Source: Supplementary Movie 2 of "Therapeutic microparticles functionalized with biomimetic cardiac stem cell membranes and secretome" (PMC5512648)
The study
The authors make cell-mimicking microparticles (CMMPs). The core is the polymer PLGA loaded with medium conditioned by human cardiac stem cells; the outside is cloaked with membrane fragments from those cells. They test how CMMPs act on cultured heart muscle cells and in mice with a heart attack.

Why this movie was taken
It belongs to the culture tests of how particles and heart cells interact. CMMPs were co-cultured with neonatal rat cardiomyocytes. A companion movie shows Control MP1, particles with the same loaded core but no membrane cloak. This is a single grey transmitted-light view; no fluorescent marker is visible. The frames carry no labels, clock or scale bar, and the frame interval is not stated. The paper says CMMPs were made similar in size to cardiac stem cells, but does not say which round objects in this field are CMMPs, or what the small floating bodies are.

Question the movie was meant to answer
Do the CMMPs move or stay still, and how does any movement relate to that of the neighbouring cardiomyocytes?

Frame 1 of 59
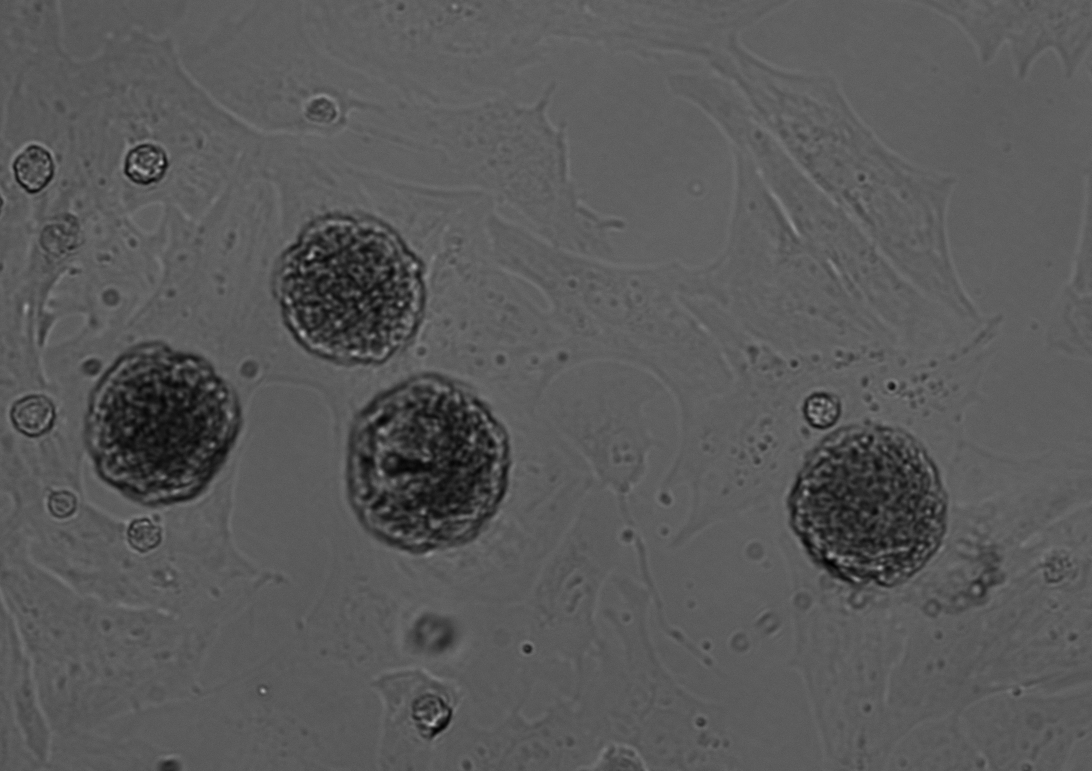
Neonatal rat cardiomyocytes lie spread and flattened on the dish, probably with some fibroblasts, as is common in such cultures. They form a thin, incomplete sheet with pointed edges, long processes and bare gaps, and a few carry faint lengthwise striations that could be contractile bundles.

On or beside this sheet sit four large, dense, granular spheres. They are probably the CMMPs, since a polymer core packed with droplets of conditioned medium would scatter light this way, though clumps of rounded cells are not excluded. The smaller round bodies could be dead or unspread cells, or debris. The blurred one below the spheres lies out of the focal plane, so it may be floating and free to drift.

In living cardiomyocytes, each action potential admits calcium, which triggers further release from internal stores; actin and myosin then shorten the cell and pull on whatever is attached. A CMMP has no such motor, so any motion must be imposed on it. The membrane cloak carries stem-cell surface proteins that may let it bind cardiomyocytes. A bound particle should move in rhythm with the cell beneath it, while a loose one should drift or jiggle independently. A single frame shows the contacts but neither beating nor attachment.

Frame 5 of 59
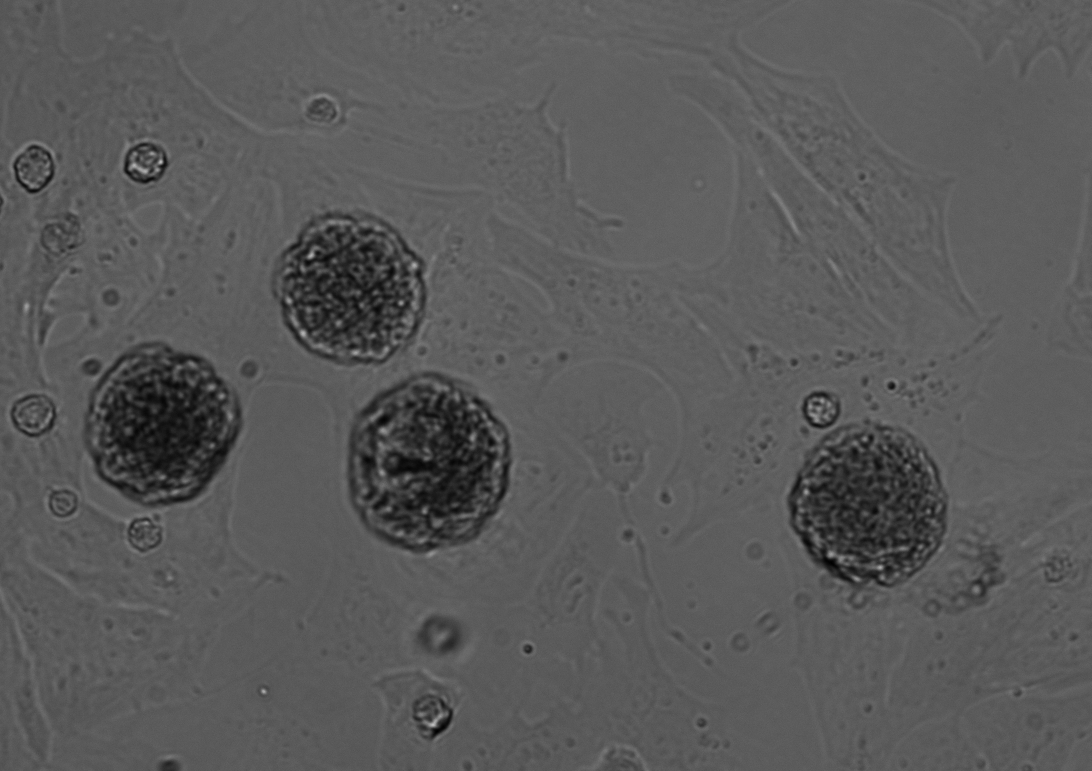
The cell sheet contracts at frame 5 and was probably already pulled at frame 1. The small round body beside the isolated sphere lies displaced toward the cells on its left at frame 1, is back at rest from frame 2 to frame 4, and at frame 5 moves toward those cells again by almost a tenth of its width. At frame 5 the lengthwise streaks in the large pointed cell dim, as shortening bundles might, and cell edges and granules shift across the sheet, so the beat is not confined to one spot.

Two of the large spheres move with it, slightly. The upper sphere of the group of three turns in place by about a degree, and the lower one turns the opposite way by nearly as much while edging away from the left-hand sphere. The left-hand sphere also turns by about a degree; the isolated one barely does. A particle has no motor, so the sheet is probably turning them.

The blurred body jumps sideways by a fraction of its width, falls back and jumps out again, also between beats, as expected of something loose in the medium.

Companion movies titled for rolling and travelling CMMPs feature one large granular sphere of this kind, so these spheres are the likelier CMMPs.

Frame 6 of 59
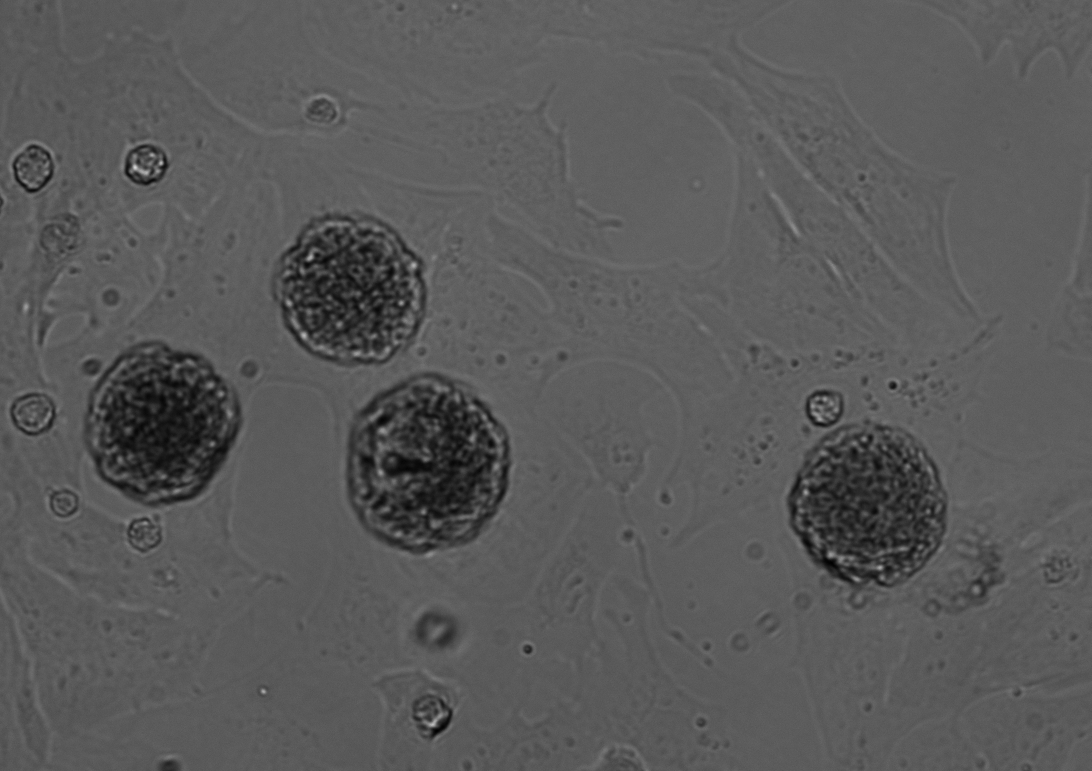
The sheet relaxes after its frame 5 contraction. The small round body beside the isolated sphere springs back away from the cells on its left in one step, a dark granule nearby moves the same way, and the lengthwise streaks in the large pointed cell regain contrast as its bundles probably lengthen. A shared cell layer moving as one would carry all of these together. The recoil takes one frame, as expected once calcium is cleared, myosin lets go and the stretched layer rebounds.

The upper and lower spheres of the group of three turn back to their resting angles in the same step, each by about a degree and in opposite directions. The small round body beneath the left-hand sphere barely changes place but also turns back by about three degrees. Movement imposed by the sheet therefore shows as turning in place more than as travel. The isolated sphere changes by only a fraction of a degree; it may be heavier, or rest on quieter cells.

The blurred body moves a little toward the sphere above it, but it has also moved between beats, so it is probably loose in the medium.

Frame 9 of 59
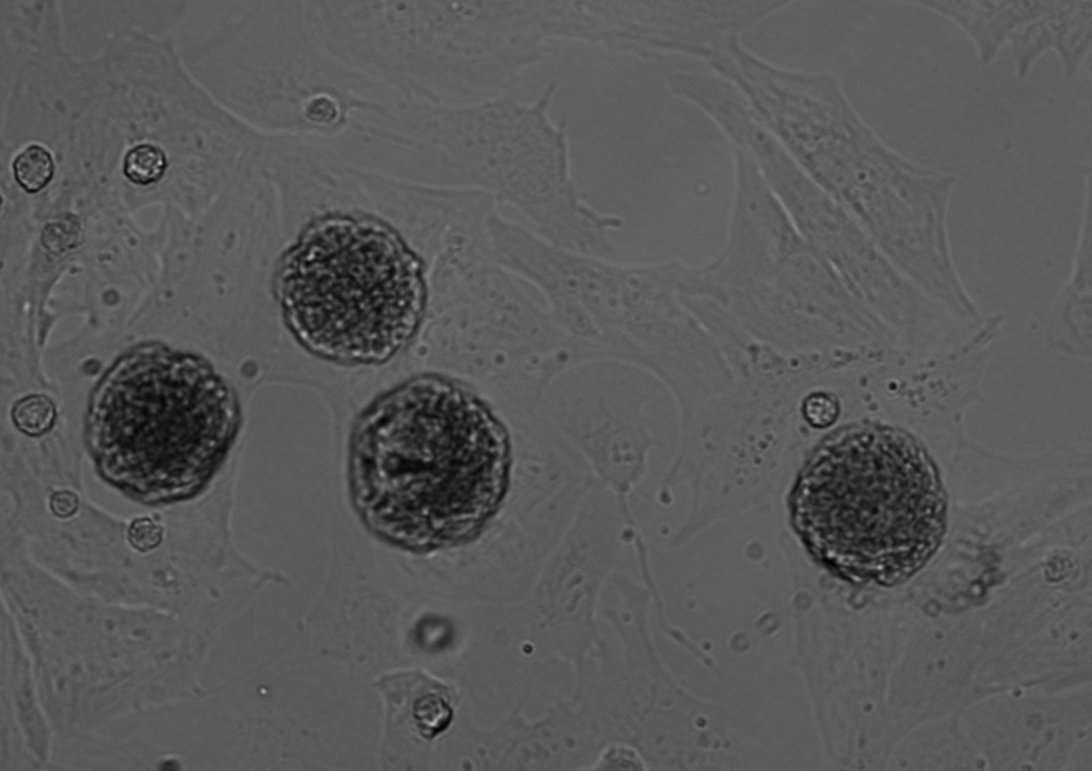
The cell sheet contracts again, four frames after the last pull. The small round body beside the isolated sphere rests through frames 7 and 8, then at frame 9 is drawn in one step toward the cells on its left, while the streaks in the large pointed cell dim. Cell edges and granules elsewhere in the sheet shift in the same step. Brief excursions separated by longer rests identify this position as the contracted one, because cells shorten quickly and spend most of the cycle relaxed.

The lower sphere of the group of three edges away from the left-hand sphere and turns by a little over a degree; the upper one turns the opposite way by about half a degree. Both stay where they are otherwise, so the beating sheet probably turns them in place. The isolated sphere turns by only about a third of a degree beside the clearly pulled body.

The blurred body drifts away from the left-hand sphere until frame 8 and then jumps back at frame 9. The shared timing could mean that beats stir the medium, but it makes similar jumps while the sheet rests.

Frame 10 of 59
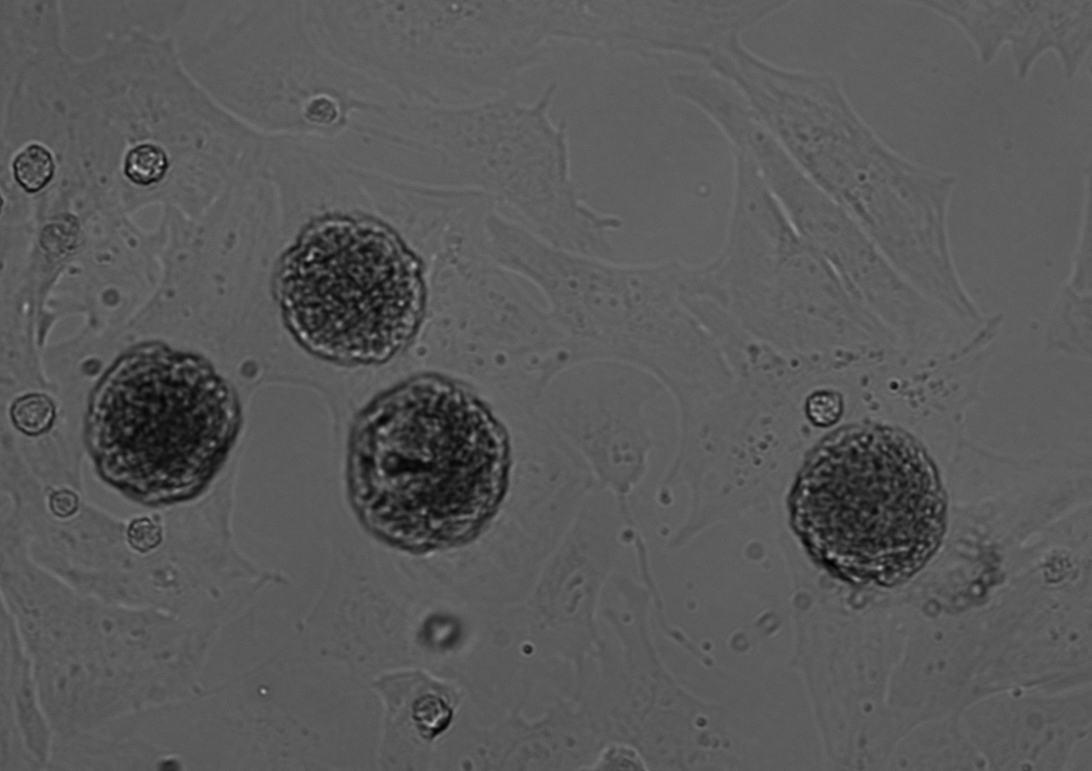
The sheet relaxes after its frame 9 contraction. The small round body beside the isolated sphere springs back away from the cells on its left, and the streaks in the large pointed cell regain contrast in the same step, so the two probably belong to one electrically coupled layer. Nothing holds the body at its displaced position beyond one frame, which means that contraction and release are both fast compared with the rest between beats.

The lower sphere of the group of three returns toward the left-hand sphere and turns back by about a degree. The upper one has most of the way turned back too, with a trace still to go. If these are CMMPs, they follow the sheet passively, although nothing yet separates membrane binding from simple contact.

The blurred body moves away from the left-hand sphere, by roughly a fifth of its width. It has now changed direction with the small body twice running, which could mean that the beating sheet pushes the medium, but earlier steps of the same size came between beats, so chance or a current remains possible.

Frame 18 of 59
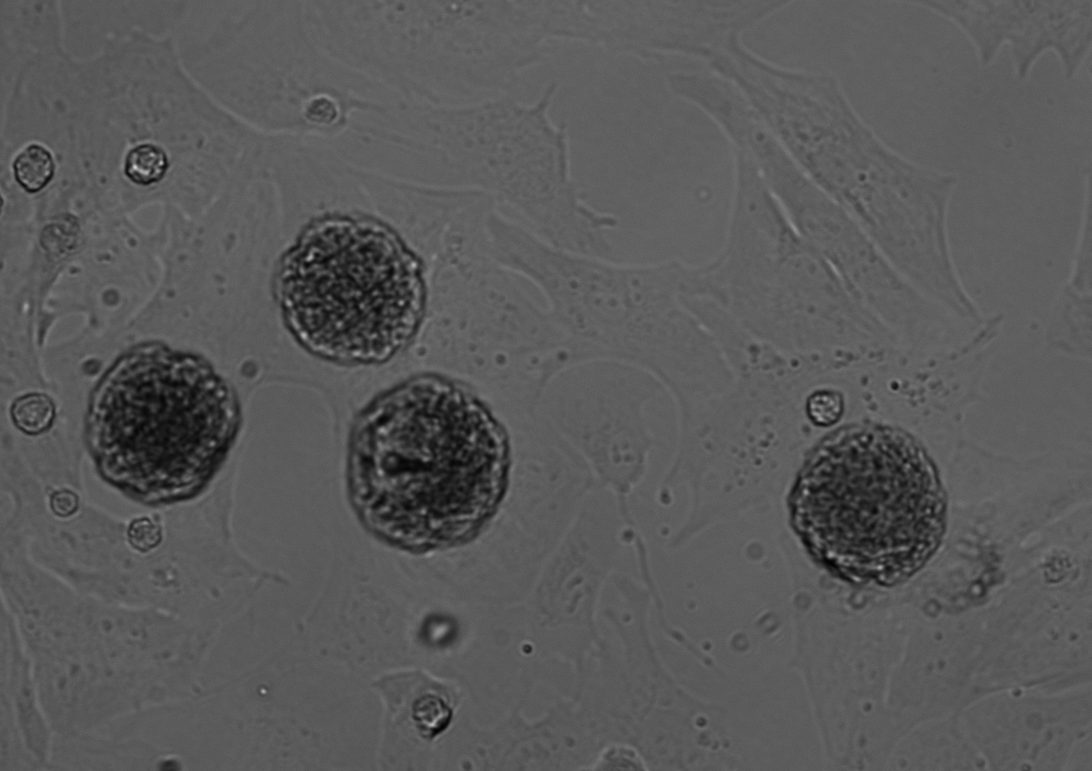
The cell sheet contracts once more at frame 14 and is relaxed by frame 15, five frames after the previous pull. The small round body beside the isolated sphere is drawn toward the cells on its left by about a tenth of its width and springs back, and the large pointed cell's streaks dim and recover with it. The spacing so far, four, four and five frames, suggests a spontaneous rhythm, though without a frame interval it gives no rate.

The two spheres of the group of three that turned at the earlier beats turn again, the lower one by about one and a half degrees and the upper one by just under one degree the other way. They rest in between and return to the same angle each time, as bodies held on an elastic layer would. The isolated sphere turns by about a quarter of a degree.

The blurred body moves toward the left-hand sphere at frames 11 and 18, while the sheet is at rest. Local currents or thermal jostling therefore dominate its motion, which separates it from the bodies that the sheet carries.

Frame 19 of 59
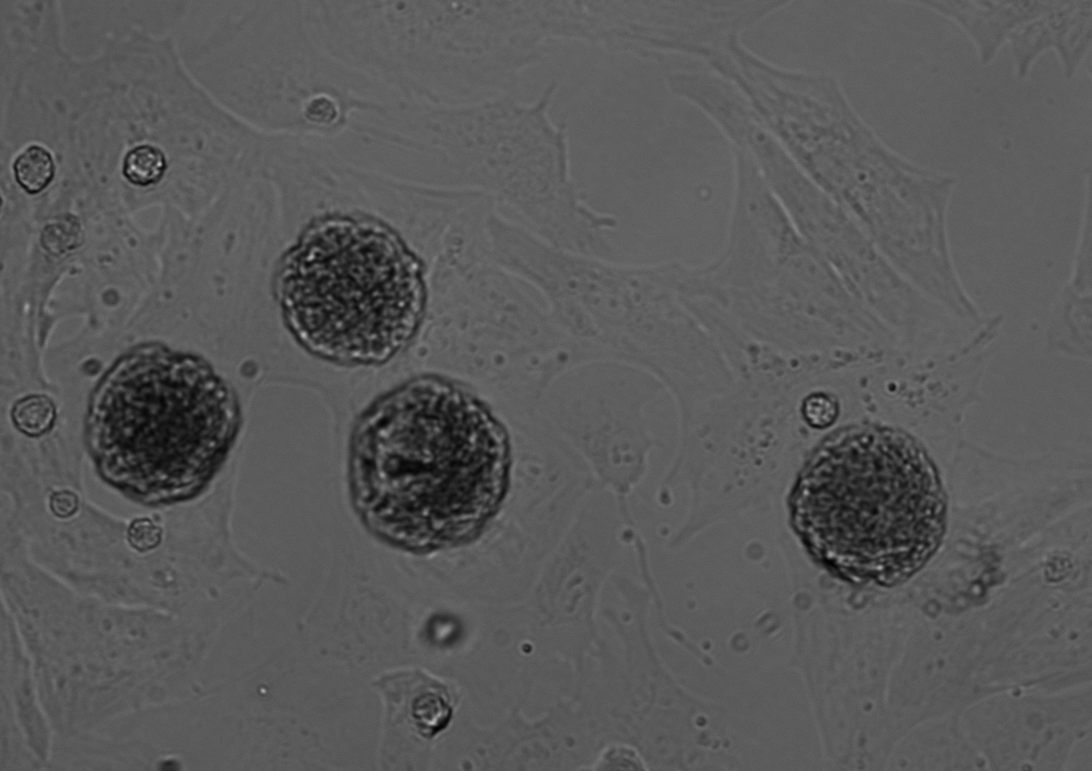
The cell sheet contracts again, five frames after frame 14, so it is beating rhythmically. The small round body beside the isolated sphere moves toward the cells on its left, the lengthwise streaks in the large pointed cell dim, and cell edges shift in the same step at the top of the culture, below the isolated sphere and in the cells of the lower left. Such wide agreement is hard to explain by jostling and fits contraction spreading through electrically coupled cells. Without a frame interval this gives no rate.

The lower sphere of the group of three edges away from the left-hand sphere and turns by about one and a half degrees, and the upper one turns the opposite way by just under one degree. If they are CMMPs, the beating sheet is moving them in time with itself. The isolated sphere follows only by about a third of a degree, too little to see as travel.

The blurred body also moves away from the left-hand sphere, but it moved as far one frame earlier while the sheet rested.

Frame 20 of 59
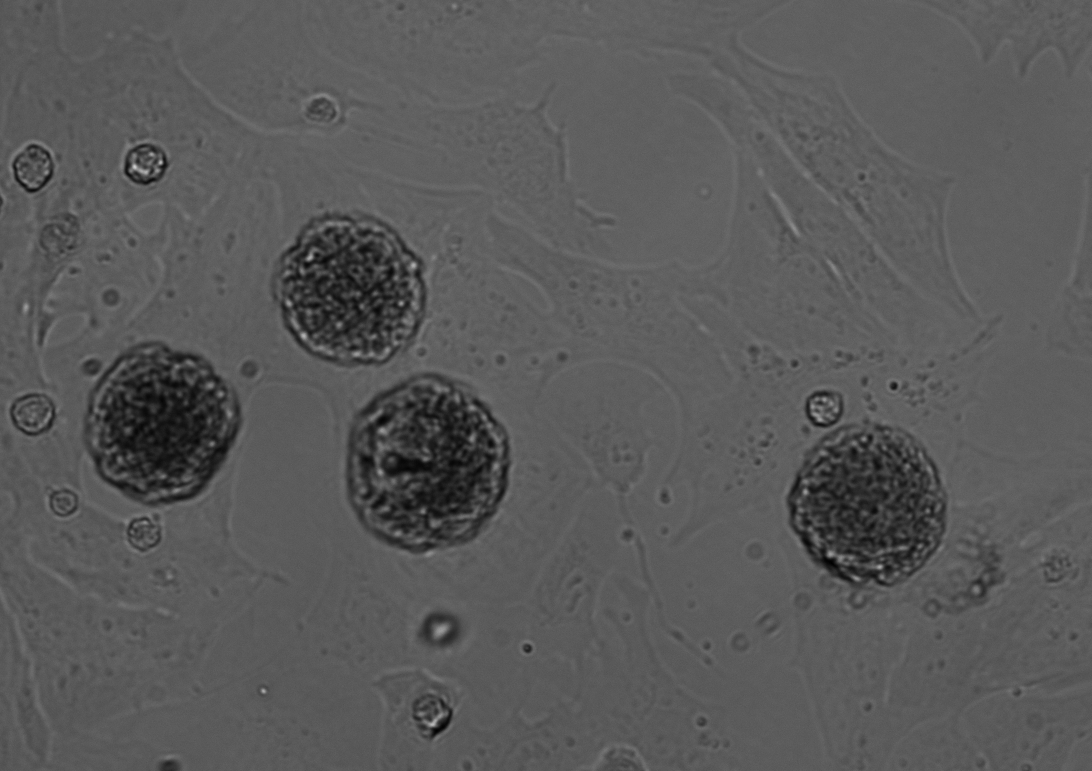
The sheet relaxes after the frame 19 contraction: the small round body beside the isolated sphere springs back away from the cells on its left, a dark granule near it follows, and the streaks in the large pointed cell brighten again. This one-frame recoil matches those at frames 10 and 15, as expected when calcium is cleared, myosin lets go and the stretched layer rebounds.

The lower sphere of the group of three edges back toward the left-hand sphere and turns back by about one and a half degrees, while its upper neighbour turns back the other way by just under one. Opposite turns cannot come from a shift of the whole image, so both are responding to the layer. Each may be bound to a contracting cell, as its membrane cloak could allow if it is a CMMP, or may simply rest on it.

The blurred body returns the same way as the lower sphere in this step. It has also moved without a beat, so this match does not show that it rides the layer.

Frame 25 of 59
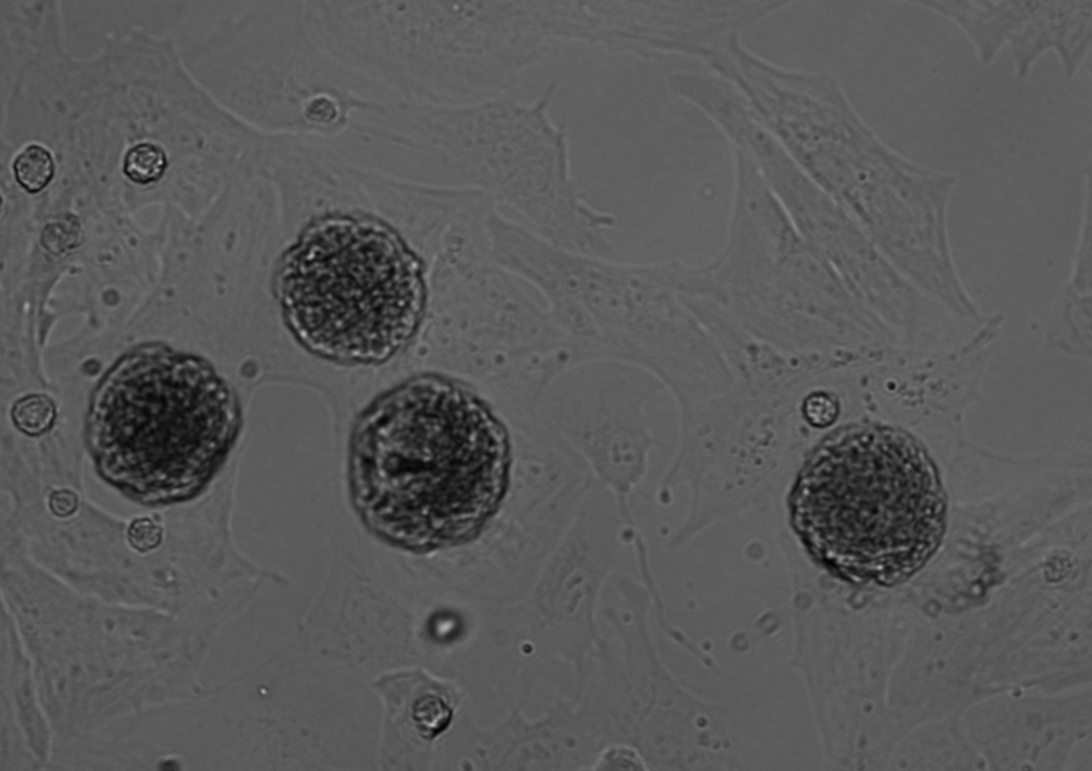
The cell layer rests for four frames and then contracts again: the small round body beside the isolated sphere stays put through frame 24 and, in one step at frame 25, moves toward the cells on its left. The large pointed cell's streaks dim with it. This pull comes six frames after the last one, where earlier gaps were four or five. The pacemaker period may not be a whole number of frames, or the rhythm may vary slightly.

The lower sphere of the group of three again edges away from the left-hand sphere and turns by a little over a degree, while the upper one turns the opposite way by about one. The left-hand sphere behaves differently. It turns by about a degree at frame 25, but it also turned the other way at frame 23, when the rest of the layer was quiet. It may sit loosely, or a cell beneath it may twitch alone.

The blurred body also shifts at frame 21, when the layer is at rest, so thermal jostling or currents must drive at least part of its motion.

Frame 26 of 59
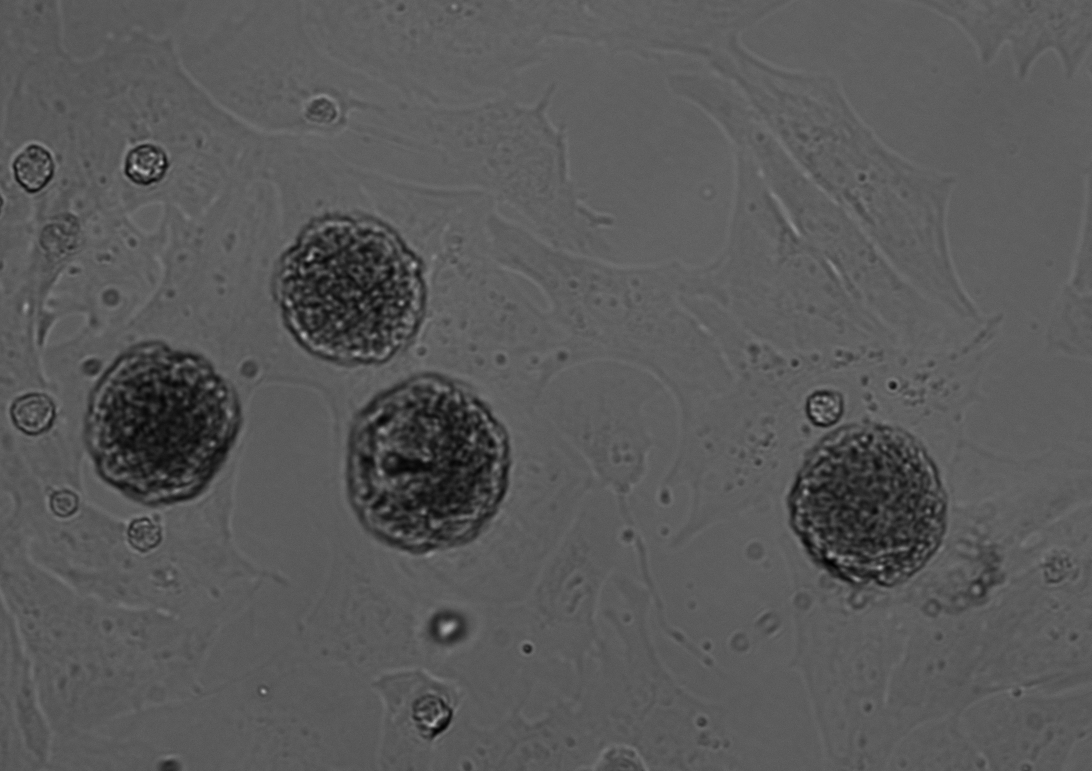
The cell layer relaxes after the frame 25 contraction. The small round body beside the isolated sphere springs back away from the cells on its left in one step, a dark granule nearby follows, and the large pointed cell's streaks regain contrast. The recoil again takes a single frame, so contraction and release are both brief compared with the rest between beats.

The three grouped spheres all turn back to their resting angles by roughly a degree each, and the lower one also edges back toward the left-hand sphere. The isolated sphere turns by only about a third of a degree beside the much larger movement of the small body, perhaps because it is heavier or sits on quieter cells. If these are CMMPs, they are coupled to the beat, but the coupling could be adhesion or plain contact.

The blurred body moves away from the left-hand sphere during this relaxation, as at frame 10 but opposite to frame 20. With no fixed phase, it probably isn't riding the layer, and stirred medium or jostling explains it better.

